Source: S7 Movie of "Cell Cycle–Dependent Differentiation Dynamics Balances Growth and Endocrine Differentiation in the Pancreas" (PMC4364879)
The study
The authors culture pieces of embryonic mouse pancreas, film them in 3-D and track single cells, to ask how individual progenitors contribute to organ growth and to the production of endocrine progenitors.

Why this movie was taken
It follows one tracked cell in an explant carrying a live reporter for endocrine differentiation. The dorsal pancreas was taken from a Pdx1-tTA/+; tetO-H2B-GFP; Neurog3-RFP (also written Ngn3-RFP) embryo at E12.5 and cultured for 24 h on a fibronectin-coated coverslip before confocal imaging. Green is H2B-GFP in nuclei of the Pdx1 pancreatic epithelial lineage; red is nuclear RFP driven by the Neurog3 promoter, reporting endocrine progenitors. Left panel: GFP and RFP; right panel: RFP alone, same field. White spots are tracking marks added by the authors. Stacks were taken every 6 min; the printed clock (h:min:s) runs from 7:00 to 24:00. Scale bar 20 µm.

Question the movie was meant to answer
What does the marked cell do over time, and does the Neurog3 reporter signal change in it or in any descendants, and if so when?

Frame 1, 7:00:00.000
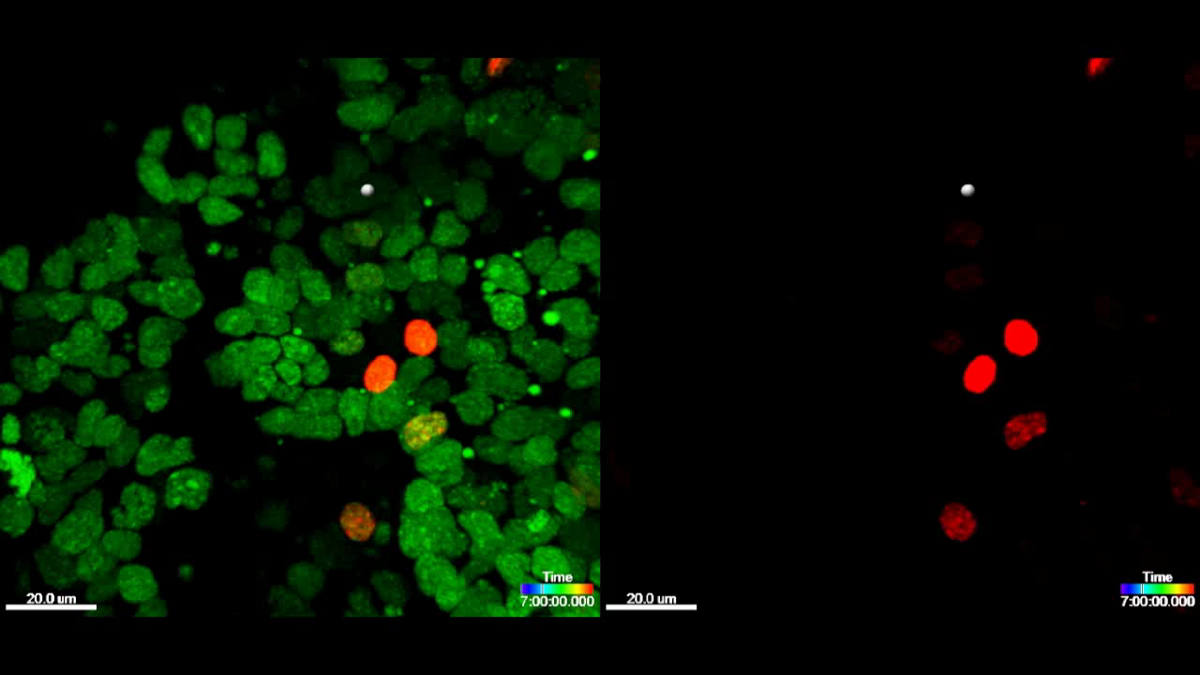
The explant is a branching epithelium of multipotent Pdx1-lineage progenitors, which here carry H2B-GFP on their chromatin. From other work, these progenitors divide within the epithelium, and at this stage they sort into tip and trunk domains. Some, mostly in the trunk, switch on Neurog3, a transcription factor restrained by Notch signalling from neighbours. High Neurog3 commits a cell to endocrine fate, and the cell usually stops cycling and leaves the epithelium. Nuclear RFP reports promoter activity with a delay for synthesis and maturation, and it outlasts the transient Neurog3 protein, so its brightness is not a direct readout of current Neurog3.

At 7:00 most nuclei are GFP-positive without visible RFP. Some ring a dark centre, perhaps a lumen, though membranes are unlabelled. A scattered minority has entered the endocrine programme to different degrees: two nuclei are intensely RFP-positive, two are intermediate and a few are barely above background. GFP in several of these supports their origin from the Pdx1 lineage.

The tracked cell sits beside the faint RFP nuclei, with dim GFP and no detectable RFP, so it is probably still a progenitor. The film can test whether it divides before the reporter rises, and whether any daughters then behave alike.

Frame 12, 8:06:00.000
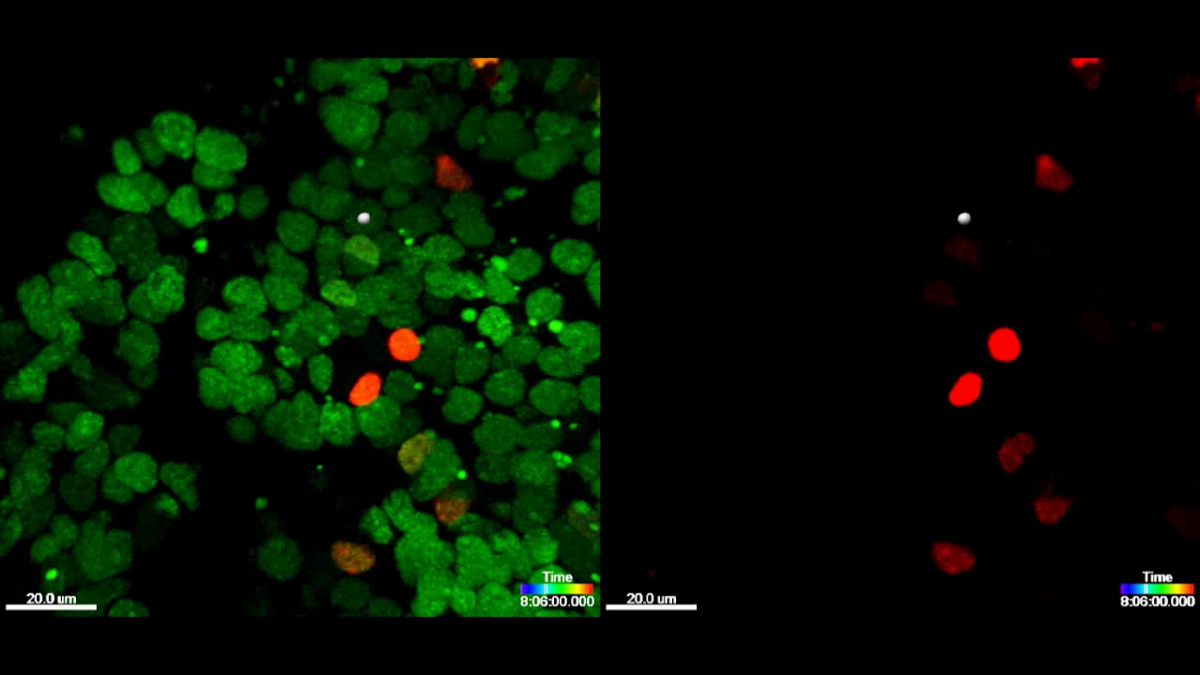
The tracked cell is still an undivided, undifferentiated progenitor at 8:06. Its nucleus stays dim for H2B-GFP with no detectable Neurog3-RFP, and it has moved about 6 µm toward the faint RFP nucleus beside it. That neighbour and the surrounding tissue shift the same way by about 4 µm, so the gap closes by only about 3 µm. Tissue flow therefore explains roughly half the move, and nuclear repositioning inside the epithelium probably adds the rest.

The endocrine programme shows no clear advance. The two brightest RFP nuclei stay bright and near each other, and the two remaining faint ones have not risen visibly. A third faint nucleus is lost after 7:12, while two moderately RFP-positive nuclei come into view, one above the tracked cell's neighbourhood and one beside the intermediate nucleus. They appear within a frame or two, too fast for new RFP synthesis and maturation, so cells moving in depth explain this better than promoter switching.

Elsewhere, progenitors are dividing: at the tissue's edge, at least two patches of condensed chromatin part into paired masses between 7:06 and 7:18.

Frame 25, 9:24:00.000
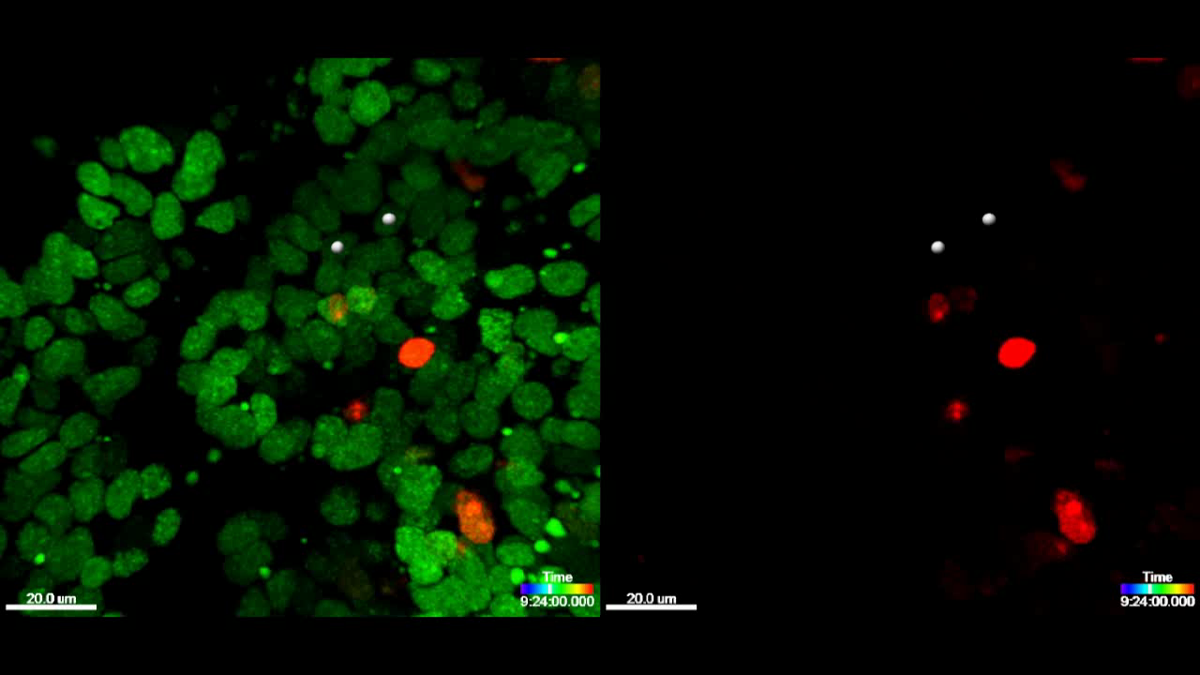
The tracked progenitor divides, and its mitosis can be followed through its dim H2B-GFP before any Neurog3 reporter signal is detectable in it. Its nucleus is large, round and very dim by 8:36. At 8:42–8:48 the chromatin becomes compact inside a dark halo free of nuclei, as expected of a rounded mitotic cell. By 8:54 two small, compact masses lie about 11 µm apart on opposite sides of that cleared space, so chromosomes separate within about 6 min. The daughters hold at 11–13 µm through 9:24, and their nuclei are becoming harder to tell from those around them. Neither has visible RFP yet, which fits two progenitors but cannot exclude recent Neurog3 onset, given the reporter's delay. Their fates remain open.

A faint RFP-positive neighbour bends into a hook at 8:42–8:48 beside the rounding mother, possibly squeezed by her or by its own movement. Condensed, rosette-like chromatin at 8:18 marks other RFP-negative progenitors in early mitosis.

Among the endocrine-committed cells, one of the two brightest RFP nuclei dwindles to a small, patchy remnant, dimming at 8:48 and brightening again by 9:12. Movement through depth probably explains this, though death is possible. RFP patches beside the faint nuclei and a bright nucleus farther away also come into view, again more likely repositioning than new expression.

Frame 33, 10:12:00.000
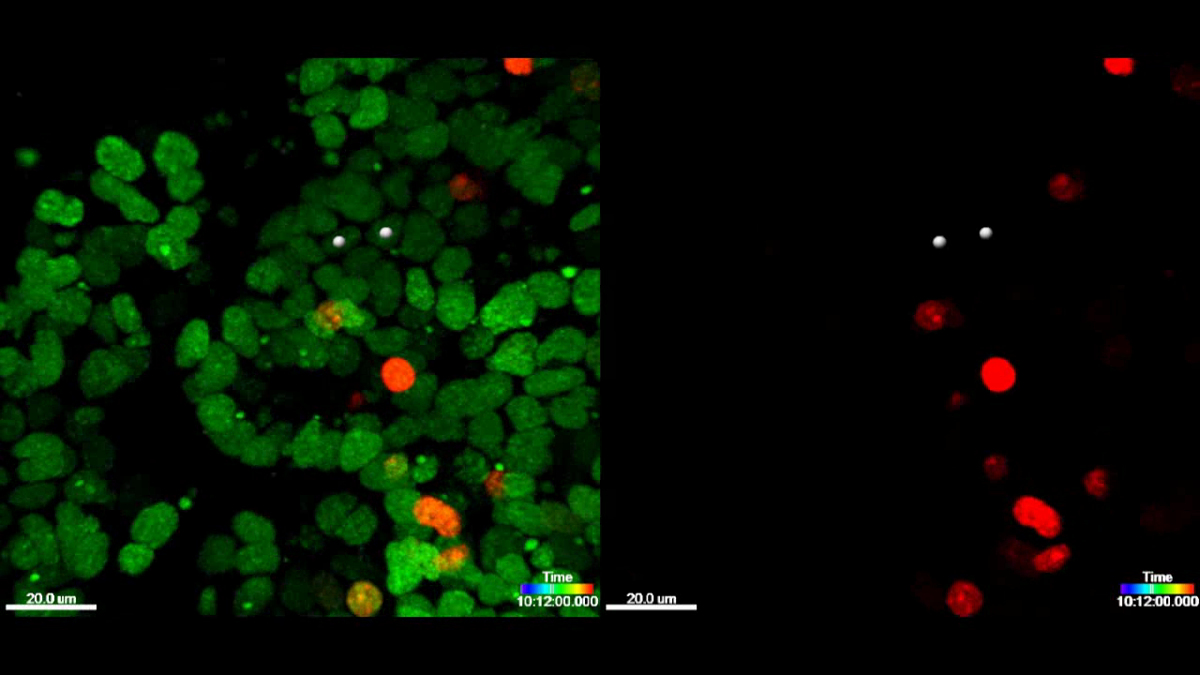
The two sisters keep a similar spacing, about 13 µm apart at 9:24 and 10–11 µm for most of the interval, so their rapid post-mitotic separation has given way to slow repositioning. Neither has detectable Neurog3-RFP more than an hour after birth. Both are probably still progenitors, although reporter delay could conceal promoter activity that started recently.

The committed cells are the more dynamic ones. The large RFP-positive nucleus rounds by 9:30, then elongates along a new axis by 9:54 as it moves about 8 µm. This suggests a cell squeezing between neighbours, as endocrine precursors are known to do, though rotation in depth would also change its outline. A smaller RFP nucleus emerges beside it by 9:42, and another, also carrying GFP, comes into view at the field's edge from 9:48. Such quick appearances fit movement through depth. The faint RFP nucleus nearest the sisters becomes rounder and fuller, without a clear rise in brightness. The patchy remnant mostly fades by 9:42 and then flickers, leaving both departure and death possible.

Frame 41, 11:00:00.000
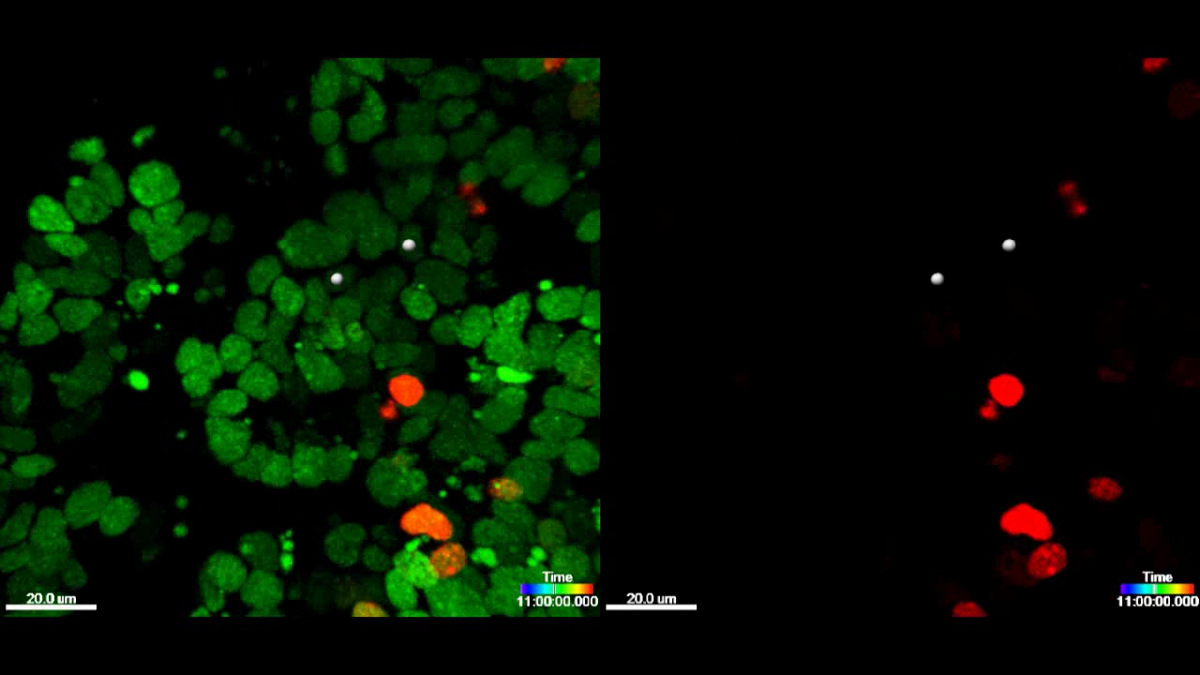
The two sisters now move apart. They stay 10–11 µm apart until about 10:30, then separate to roughly 16 µm by 10:54 and 18 µm by 11:00, far enough that other nuclei probably lie between them. Neither shows Neurog3-RFP two hours after birth, so both are probably still progenitors. Dispersal within a crowded, rearranging epithelium explains this better than commitment, although reporter lag still limits that inference.

Their faint RFP neighbour fades from 10:42 and is nearly gone by 11:00, while a small RFP body beside the bright round nucleus strengthens. RFP is long-lived, so the loss more likely reflects movement in depth than promoter shutdown. The RFP nucleus on the sisters' other side shrinks into two small patches, from either partial exit or fragmentation.

A progenitor at the tissue edge condenses its chromatin by 10:30 and looks compact by 10:42, consistent with mitosis. Bright, compact GFP bodies with small fragments appear elsewhere by 10:54, suggesting some cells are also dying.

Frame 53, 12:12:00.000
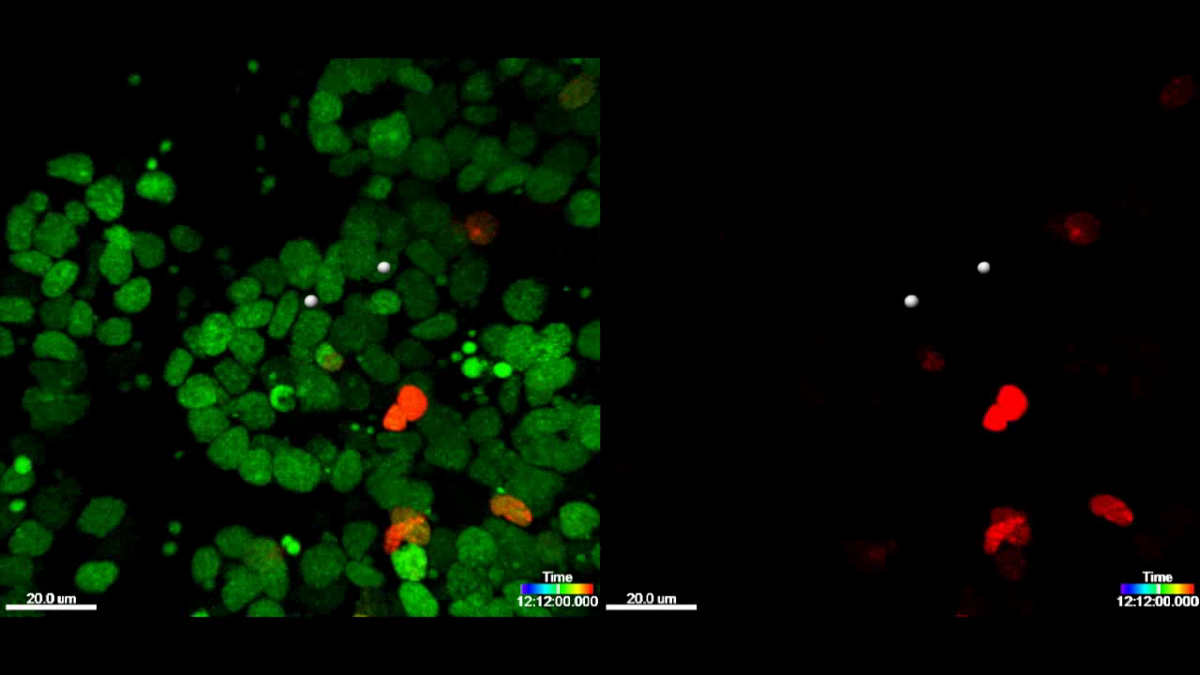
The sisters now travel together. Their spacing holds at about 17–18 µm while both shift roughly 7 µm the same way, unlike the bright RFP pair, so the epithelium around them is probably flowing locally. More than three hours after birth, neither shows Neurog3-RFP, so both are probably still progenitors and their earlier separation was not followed by detectable reporter expression.

The sisters' faint RFP neighbour returns by 11:12, carrying GFP, which supports movement in depth over promoter shutdown. The patches on their other side prove to be two adjacent committed cells. One brightens at 11:12–11:24 and then mostly fades, while the other fills out into a full, round, dimmer nucleus by 11:42, favouring partial exit over fragmentation. The small body beside the bright round nucleus fills out by 11:12 and stays pressed against it. They are probably two committed cells in contact, though sisterhood cannot be judged.

Turnover continues among progenitors: at the tissue edge, chromatin condenses at 11:48 and two compact masses lie there at 12:00, consistent with mitosis. Elsewhere, a bright compact GFP body breaks into round globules by 12:00, strengthening the case for apoptosis.

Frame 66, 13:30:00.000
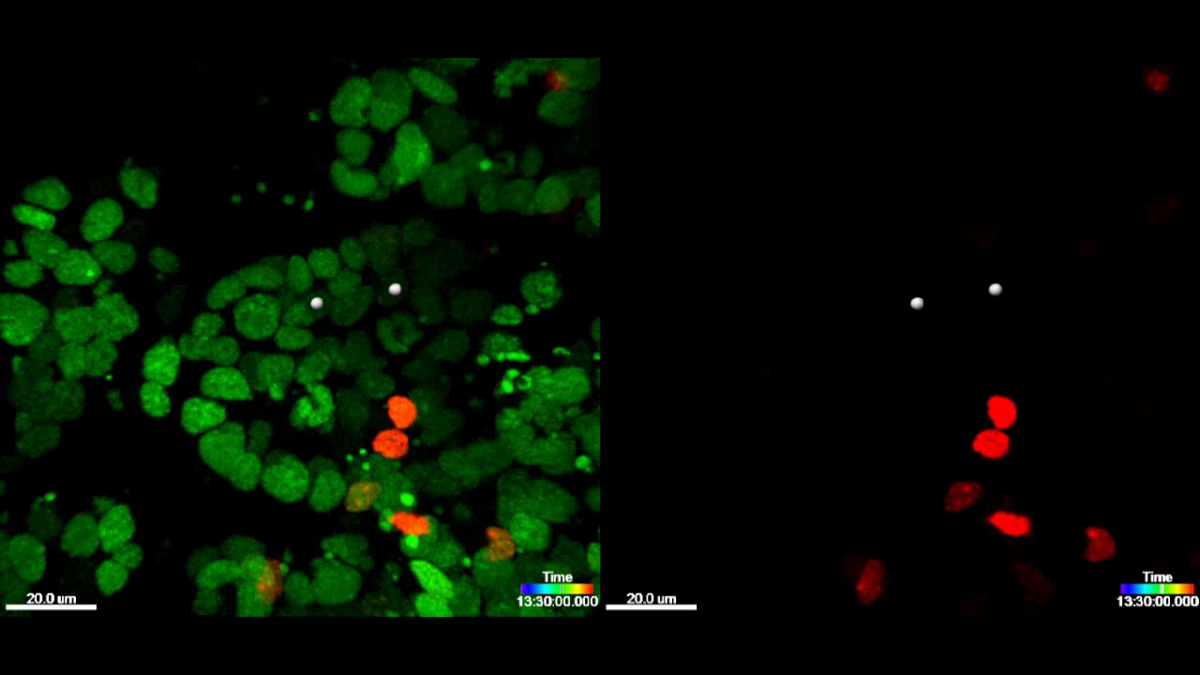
The sisters drift apart and come back together: their spacing rises from about 18 µm to nearly 24 µm by 12:36–12:48, then returns to 16–18 µm by 13:18–13:30. Their separation is therefore reversible, fitting repositioning within a fluid epithelium rather than steady dispersal. Neither shows Neurog3-RFP about 4.5 h after birth, strengthening the view that both are still progenitors. Their two weakly RFP-positive neighbours vanish, one by 12:24 and the other by about 13:06, probably by leaving the imaged depth.

The strongly committed cells rearrange without dividing visibly. The bright pair stays in contact while the smaller nucleus fills out and rounds. Lower down, another bright nucleus rounds by 12:48, stretches by 13:06 and separates from its dimmer, GFP-positive companion, suggesting contacts between committed cells can be brief.

Progenitors keep cycling: a rosette of condensed chromatin at 12:36 gives way to two flattened bars at 12:48, consistent with anaphase. Bright GFP globules persist, so death continues alongside growth.

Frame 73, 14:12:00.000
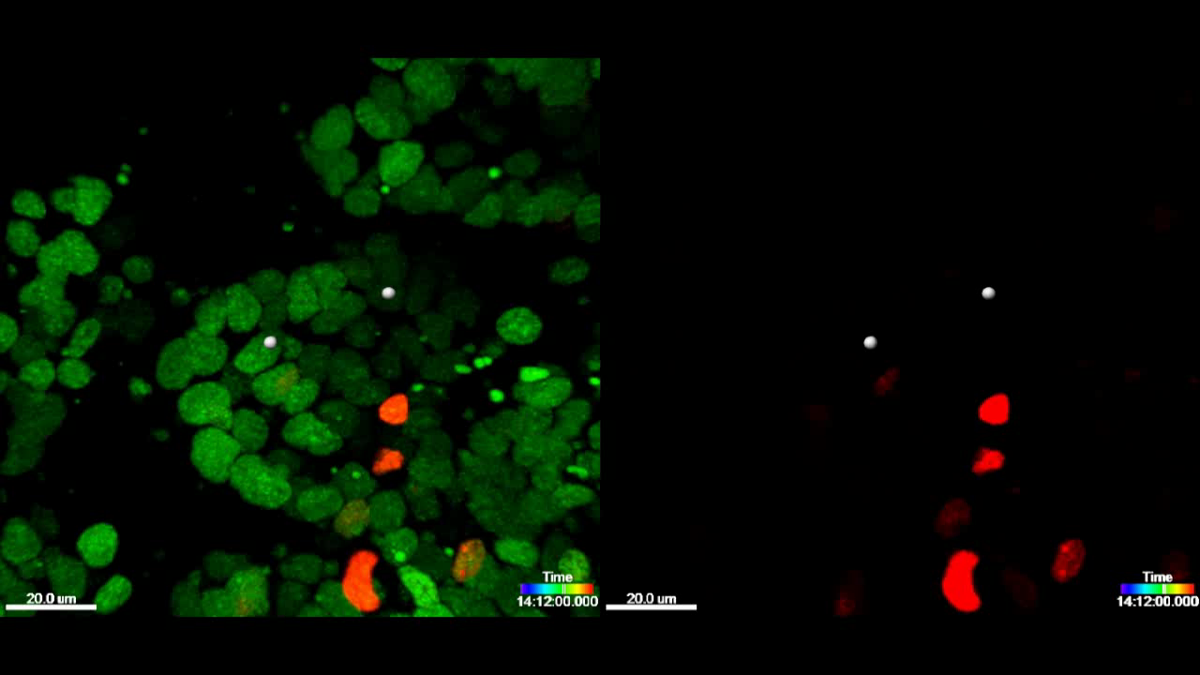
The sisters separate more widely than before, mostly because one travels about 13 µm while the other shifts only about 2 µm. Their spacing holds near 18–19 µm until 13:48, then reaches 28 µm by 14:12. Neighbouring nuclei drift the same way but less far, so tissue flow probably combines with the sister's own movement. Neither sister shows Neurog3-RFP about five hours after birth, so both still look like progenitors. A faint RFP nucleus emerging from 13:42 is a neighbour that the moving sister approaches, not the sister itself.

Two committed cells lose contact: a gap opens between the long-paired bright nuclei by 13:42, so even hours of contact can end. Below them, another RFP-positive nucleus bends into a crescent while moving about 17 µm, strengthening the case for squeezing between neighbours.

A progenitor's condensed chromatin forms a rosette at 13:36. Two nuclei occupy that region at 13:42, but one is already large and decondensed, so a completed division is uncertain.

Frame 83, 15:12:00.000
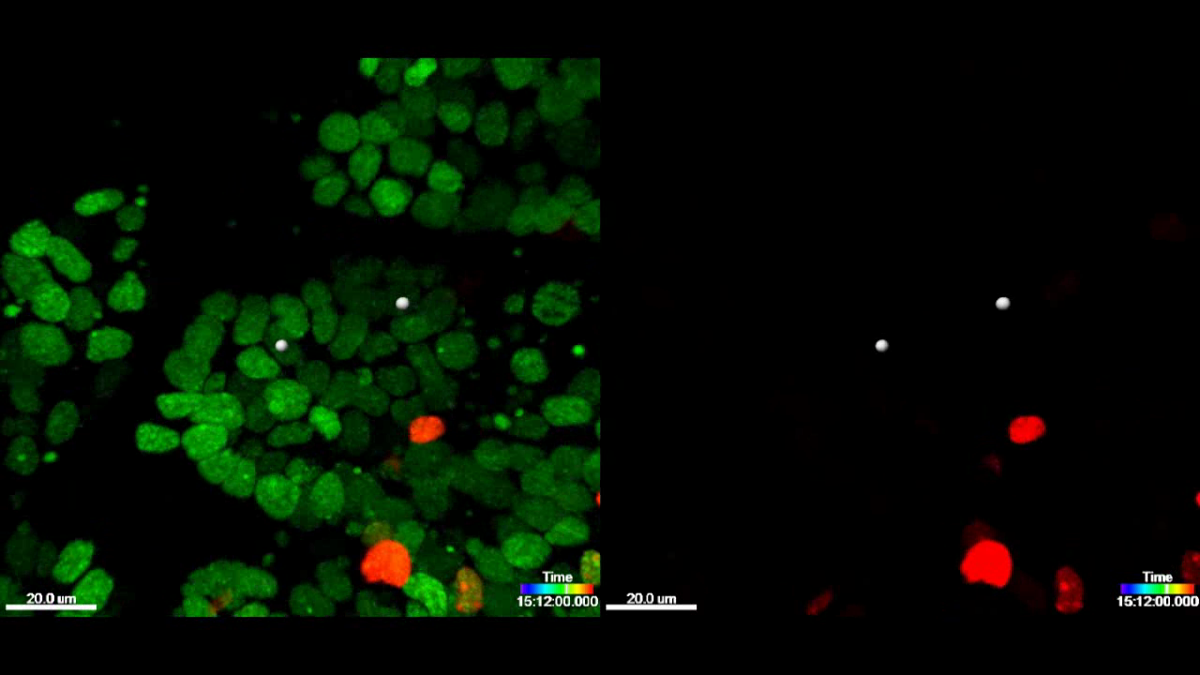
The sisters stay far apart, about 28–32 µm, so their last separation has become a sustained one rather than an immediate rebound. Six hours after birth neither shows Neurog3-RFP, so both still look like progenitors. The faint RFP nucleus near one sister is lost by 14:24, too fast for reporter decay and probably a shift in depth.

Progenitors around them give strikingly clear mitoses. In the upper epithelium, chromatin condenses at 14:36, lines up as a plate at 14:42, parts into two masses by 14:48 and relaxes into ordinary nuclei by 15:12, so metaphase to separation takes about 6 min. Near the sisters, another progenitor forms a ring-like rosette at 14:48–14:54 and has two compact masses about 10 µm apart by 15:00. Such RFP-negative divisions expand the progenitor pool, though daughters' fates remain open.

Committed cells keep deforming without visible division. The smaller nucleus of the former bright pair shrinks abruptly to a trace by 14:30, probably leaving the imaged depth. Its former partner elongates as it moves away, while the crescent-shaped nucleus straightens, then rounds by 15:12, as though released from a tight gap.

